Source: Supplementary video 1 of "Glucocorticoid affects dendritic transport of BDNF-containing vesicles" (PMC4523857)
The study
The authors film fluorescently tagged BDNF, a secreted neurotrophic factor packed into vesicles, in cultured rat cortical neurons, and test whether the synthetic glucocorticoid dexamethasone affects the transport of these vesicles in dendrites.

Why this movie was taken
It is the untreated-type baseline, an overview of one neuron in the control condition (no dexamethasone). Neurons from postnatal day 1-2 Wistar rats were grown on an astroglial feeder layer, transfected with BDNF-GFP at 10-11 days in vitro and imaged about 18-24 h later at 37 °C. The single grey channel is BDNF-GFP fluorescence (brighter means more BDNF-GFP), taken with a 40x oil objective on a fluorescence microscope. One panel; no cell structure is labelled in the frames. Images are about 1 s apart for about 2 min; the printed clock runs from 00:00:00.000 to 00:02:00.527. Scale bar 20 µm. Another movie enlarges part of this same neuron.

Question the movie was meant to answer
How is BDNF-GFP distributed in a control neuron, and do the BDNF-GFP vesicles change position over two minutes, and if so, how?

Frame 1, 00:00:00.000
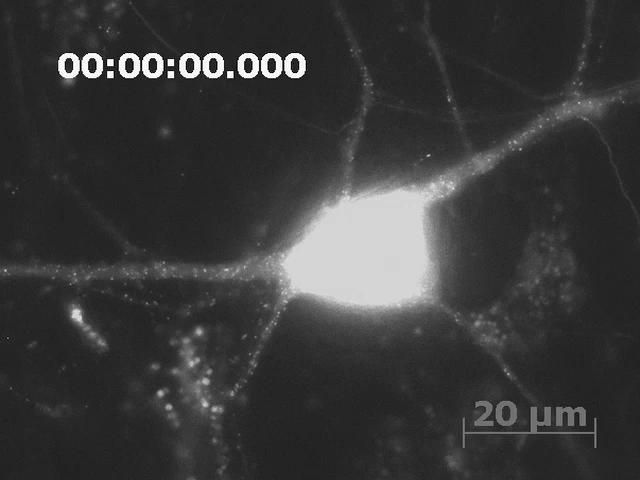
This cortical neuron is making BDNF-GFP in its cell body and has already stocked its dendrites with it. In neurons generally, proBDNF enters the ER, passes through the Golgi and is packed into dense-core vesicles. Kinesin and dynein haul these along microtubules until they pause, are captured or fuse to release BDNF. Because dendritic microtubules have mixed polarity, a vesicle can travel either outward or back toward the soma. The experiment asks how this traffic runs without dexamethasone, setting the baseline for judging the hormone's effect.

The soma holds so much BDNF-GFP that it saturates the image, probably from ER and Golgi cargo under strong overexpression, so vesicles inside it cannot be resolved. The thick processes leaving it, most likely dendrites, carry many small discrete puncta over a dimmer haze, which may be ER-resident BDNF-GFP plus out-of-focus vesicles. Puncta lie all along the shafts and into side branches, so BDNF-GFP has already been delivered well beyond the soma. Each spot is diffraction-limited and could be one vesicle or several. The coarser granular clusters away from these shafts may be autofluorescent lysosomes in feeder glia, or debris. A single frame cannot tell which vesicles are moving and which are parked.

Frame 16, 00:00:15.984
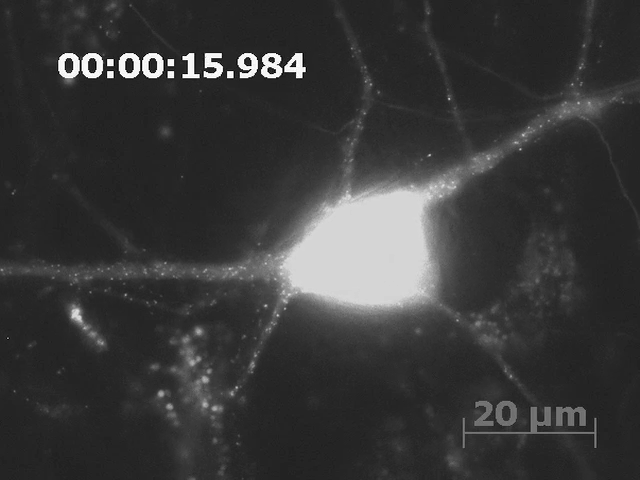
The neuron holds most of its dendritic BDNF-GFP puncta in place while a minority shift within seconds, so the dendrites carry a mixture of paused and mobile vesicles. The dendrites themselves and isolated spots outside the shafts stay still, so stage drift cannot explain the changes. Many bright puncta along the thick dendrite keep their places across these 16 seconds, as does one toward the end of the short lower process. In other cortical neurons, 64% of dendritic BDNF-GFP puncta did not move or only fluttered, and the rest averaged about 0.5 µm/s (PMC1180452).

One relocation is clear. At about 9–12 s a punctum at the edge of the slender process above the soma steps roughly 0.8 µm sideways into a dim swelling beside the shaft, then stays. The swelling could be a spine or a passing bouton, so this may be local delivery and capture, though nothing here marks a synapse. Small changes elsewhere in the crowded shafts could be short runs, jiggling or slight focal shifts, and net direction remains open. There is no sign of bulk release or emptying.

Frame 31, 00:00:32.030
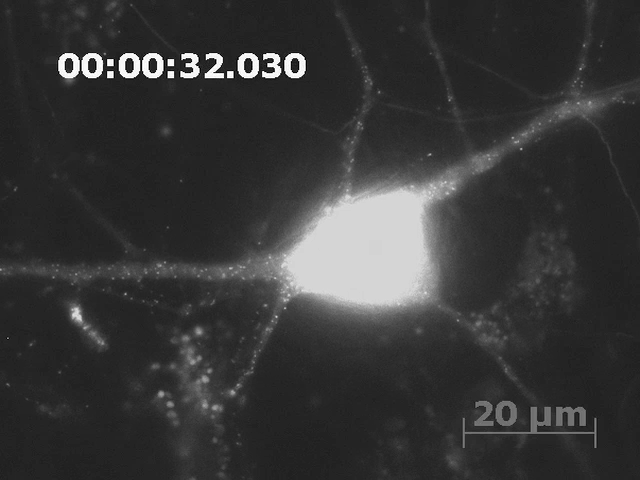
The neuron slides a few BDNF-GFP vesicles slowly along its processes and launches one fast one, while most dendritic puncta stay put. In the slender process above the soma, a bright punctum leaves its place at about 20 s and creeps some 1.5 µm toward the soma by 29 s, near 0.2 µm/s. Meanwhile a lone punctum in the empty-looking territory beside the thick dendrite, parked until about 15 s, shifts roughly 1 µm nearer that dendrite by 28 s and parks again. At about 28–30 s another appears just off the thick dendrite as a short streak, moves away from it and pauses by 31–32 s. These last two probably ride a neurite too thin and dim to see.

Slow creep of this kind could reflect intermittent motor engagement, opposing motors or drag from tethers. A small spot beside the base of the thick dendrite and another next to the opposite dendrite hold position throughout; they may be tethered, for instance to actin, or lie outside the dendrite. Dendritic signal falls only a few per cent, in step with the surrounding field, which suggests bleaching more than release.

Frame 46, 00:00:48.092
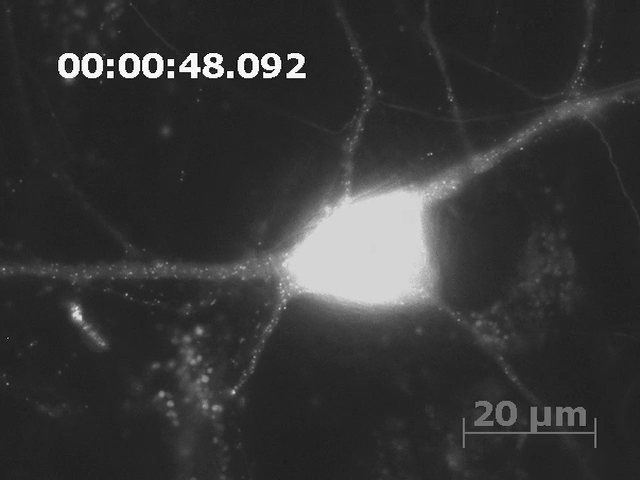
A BDNF-GFP vesicle has travelled outward from beside the thick dendrite along a path with no visible shaft, showing that cargo moves outside the obvious dendrites too. After its short pause it runs away from the thick dendrite from about 33 s at roughly 0.5 µm/s, reaches the parked punctum near 44 s, apparently passes it, and slows just beyond. The two now sit side by side about 1.5 µm apart. From the opposite end of the same path, a second vesicle arrives at about 43 s, covers roughly 1.7 µm toward the thick dendrite in 2 s (near 0.8 µm/s), then holds still through 48 s. Both probably ride a neurite too thin and dim to see, perhaps an axon from this or another cell; drifting debris would not keep to one line and stop so abruptly.

Motor-driven runs ending in pauses fit both movements. The speeds overlap those measured for BDNF-GFP elsewhere, 0.73 µm/s on average in axons and 0.47 µm/s in dendrites (PMC1180452), so they do not identify the neurite. Most dendritic puncta, including the spots beside the thick dendrite's base and the opposite dendrite, stay put. Dendritic signal dims only slightly, together with the rest of the field.

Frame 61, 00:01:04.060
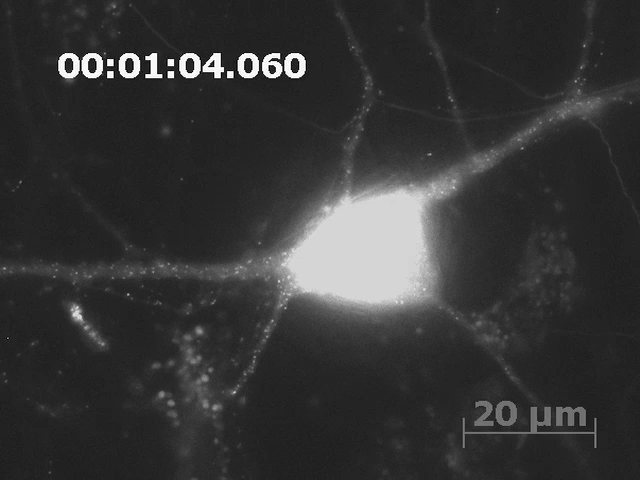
The thin, unseen neurite beside the soma now carries BDNF-GFP vesicles in both directions at once. The vesicle paused at its far end resumes by about 51 s and runs toward the thick dendrite at about 1.6 µm/s, smeared into a streak by its movement during exposure. It covers over 20 µm and comes within a few micrometres of the dendrite at 64 s. Meanwhile the upper member of the pair heads the opposite way at about 0.4–0.7 µm/s. They apparently cross near 55 s, though identities could swap there. The pair's lower member stays parked while the faster vesicle apparently passes it.

Sustained opposing runs along one narrow path strengthen the case for a neurite. Kinesin and dynein probably drive them, but without knowing microtubule polarity I cannot assign motors or outward direction. The thick dendrite also shows a clear run now: between about 48 and 63 s a punctum travels some 6 µm away from the soma at 0.3–0.4 µm/s, passing stationary neighbours. It is slower than the fast vesicle, though a thin neurite lying over the shaft cannot be excluded. Most other dendritic puncta hold their places.

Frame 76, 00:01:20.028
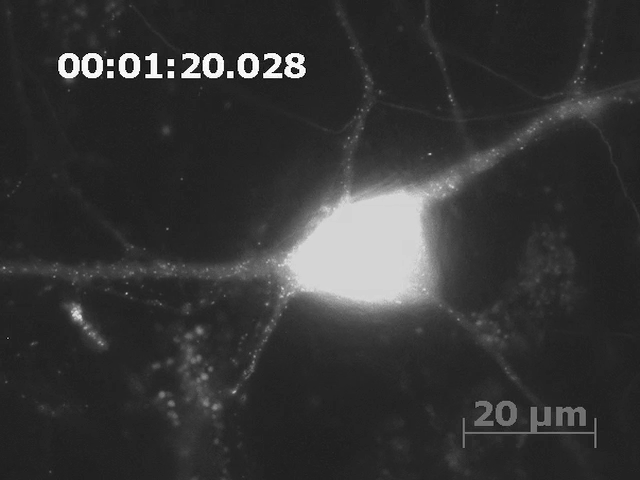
BDNF-GFP vesicles in the thin, unseen neurite alternate between running and pausing. Near the thick dendrite a punctum appears at about 66–67 s, pauses until 71 s, moves about 1.5 µm away from the dendrite in 4 s and then stalls through 79 s. Its average of about 0.2–0.3 µm/s therefore hides a pause and a short step. It could be the fast vesicle that approached the dendrite by 64 s, now reversed, or new cargo.

The vesicle already heading away from the dendrite continues at about 0.5–0.6 µm/s until it meets another parked punctum at the far visible end near 75 s, where I lose it. The parked vesicle between them stays still throughout.

A second dim, thin neurite farther from the soma also carries traffic both ways: two vesicles cross near 71 s at roughly 1.3–1.6 µm/s, beside others that remain parked. Bidirectional movement is thus not peculiar to one path. Both tracks are probably axons or fine branches, but neither is identified. Most puncta in the large dendrites hold position, and their signal declines only slightly, in step with the field.

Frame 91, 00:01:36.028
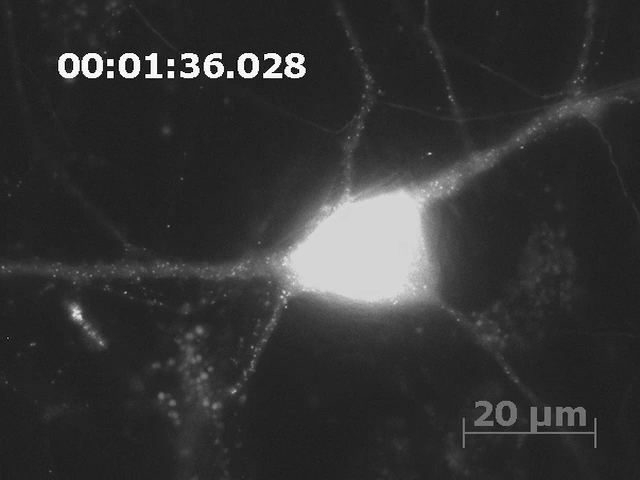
A dim BDNF-GFP vesicle runs down the thin, unseen neurite beside the soma while the two brighter vesicles there stay parked. It sets off from the far visible end at about 80 s, heads toward the thick dendrite at roughly 0.8 µm/s for some 8–9 µm, then slows abruptly near 91 s to about 0.1 µm/s. Its run and brake fit motor-driven transport passing into a near-pause; partial motor detachment, opposing motors or tethers to actin could each cause the slow phase. Of the parked pair, the one nearer the thick dendrite shifts only about 0.3 µm farther from it and the other does not move measurably, so running and held cargo share one narrow path.

Dendritic cargo moves too. In the distal part of the slender process above the soma, a vesicle runs about 4 µm toward the soma at around 1 µm/s at 90–94 s and then turns back. Such a reversal is compatible with mixed-polarity microtubules or with a switch between motors. Most other dendritic puncta, including the spots beside the thick dendrite's base and beside the slender process, hold their places, with only slight dimming.

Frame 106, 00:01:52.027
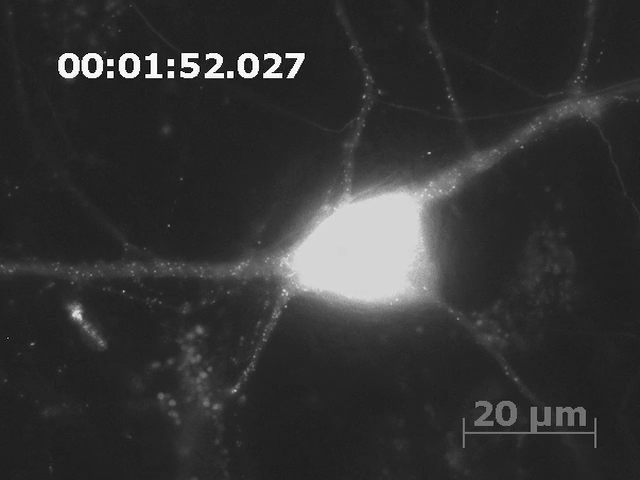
BDNF-GFP transport restarts in several places. In the thin, unseen neurite, the dim vesicle that had slowed resumes at about 101–102 s and runs toward the thick dendrite at 0.7 µm/s. It apparently passes the parked vesicle near 107–108 s without displacing it and is still moving at 112 s. The two bright vesicles stay within about 0.3 µm of their places; the one it passes has been still for over 80 s, which suggests sustained capture or motor inactivity.

Two vesicles also run away from the soma in the dendrites. A bright one moves about 5 µm along the slender process above the soma at roughly 0.5–0.6 µm/s between 100 and 109 s, then slows. In the thick dendrite, a punctum parked for more than 45 s sets off near 101 s and covers about 6 µm by 112 s, so a parked vesicle is not necessarily permanently anchored. Either could lie in a fine neurite over the shaft, but both follow the dendrite closely. The spots beside the thick dendrite's base and beside the slender process hold on, as does the bright punctum near the end of the short lower process.

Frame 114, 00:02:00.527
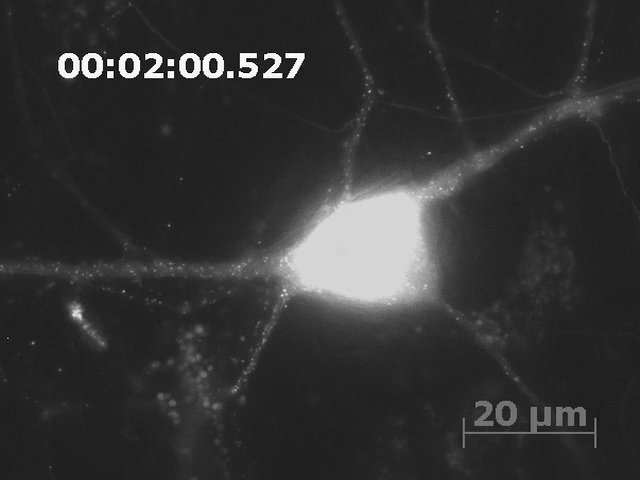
The neuron ends the recording with a BDNF-GFP vesicle arriving where another is already parked. In the thin, unseen neurite, the dim vesicle slows from about 0.7 to 0.3 µm/s as it nears the bright one closest to the thick dendrite, and by 119–120 s the two cannot be told apart. The site may capture cargo, as a bouton might, or the newcomer may only be passing. The other parked vesicle does not move, so one path holds both running and anchored cargo. In the slender process above the soma, the vesicle that ran outward creeps another 0.9 µm or so and stops. The spot beside the thick dendrite's base remains fixed.

Across two minutes, this control neuron kept BDNF-GFP in its soma and along its dendrites, held many puncta in place and moved others in intermittent runs in either direction. Dendritic signal has fallen smoothly by roughly a fifth since the start while the rest of the field dimmed too, which suggests mainly bleaching. Release from a few vesicles could go unnoticed against this decline.

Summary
This cortical neuron makes BDNF-GFP in its soma, which stays saturated throughout, and has stocked its dendrites with puncta. From other work, these are probably dense-core vesicles that kinesin and dynein carry along microtubules, alternating with pauses. Many dendritic puncta hold their places: about six in ten bright ones still have a punctum within 0.3 µm some 16 s later, against about 14% expected by chance. The rest move, fade or appear.

The clearest runs occur beside the soma, probably in a neurite too dim to see. One vesicle moves away from the thick dendrite at about 0.5 µm/s from 29 s, pauses, and reaches the far visible end near 75 s. A second arrives from that end at 43 s, pauses, then runs the opposite way at about 1.6 µm/s at 51–64 s. A third, dimmer, runs toward the thick dendrite at 0.7–0.8 µm/s at 80–91 s and 101–114 s, with a slow phase between. All three apparently pass one vesicle that stays parked from about 28 s to the end. A second thin neurite shows opposing runs crossing near 71 s.

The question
The movie largely answers the question for this one neuron. BDNF-GFP fills the soma and lies as discrete puncta over a haze along dendrites and their branches, from 0 to 120 s.

Vesicles do change position, by intermittent runs in either direction separated by pauses. Several runs follow dendritic shafts: about 1.5 µm toward the soma at 20–29 s and outward at 100–109 s in the slender process, and two outward runs of about 6 µm in the thick dendrite at 48–63 s and 101–112 s. The enlarged movie of the same thick dendrite shows the same mix of many stationary puncta and a few short runs both ways. This resembles earlier cortical neurons, where 64% of dendritic BDNF-GFP puncta were stationary or fluttering and moving ones averaged 0.47 µm/s, against 0.73 µm/s in axons (PMC1180452). Identities can swap where vesicles cross, fine neurites may overlie the dendrites, and these few runs do not establish a net direction. One control neuron also says nothing about dexamethasone.

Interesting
1. Three vesicles slow or stop at nearly the same place in the thin neurite beside the thick dendrite: one pauses near 31–32 s, one parks from about 80 s, and the dim one slows there at 114–120 s. It may be a preferred capture site, such as a bouton, although the last may simply meet the vesicle already parked. I am fairly sure of the repeated position, but unsure of its cause. Longer kymographs with synaptic and axonal markers would test it; actin disruption would test tethering.

2. The dim vesicle drops from about 0.8 to 0.1 µm/s at 91 s, creeps for 10 s and then runs on in the same direction at 0.7 µm/s. Opposing motors, drag or unresolved brief pauses could explain the slow phase. I am confident of the slow movement, but not of the mechanism. Faster imaging with acute kinesin or dynein inhibition could separate these.

3. The granular clusters beside the neuron lose about half their signal over two minutes, against roughly 15–25% for the dendrites. They may be bleaching glial autofluorescence, though BDNF-GFP taken up by glia or a focus change is possible. I am confident of the difference but not of its cause. Untransfected controls, GFP immunostaining with GFAP and LAMP1, and focus-locked imaging would help.

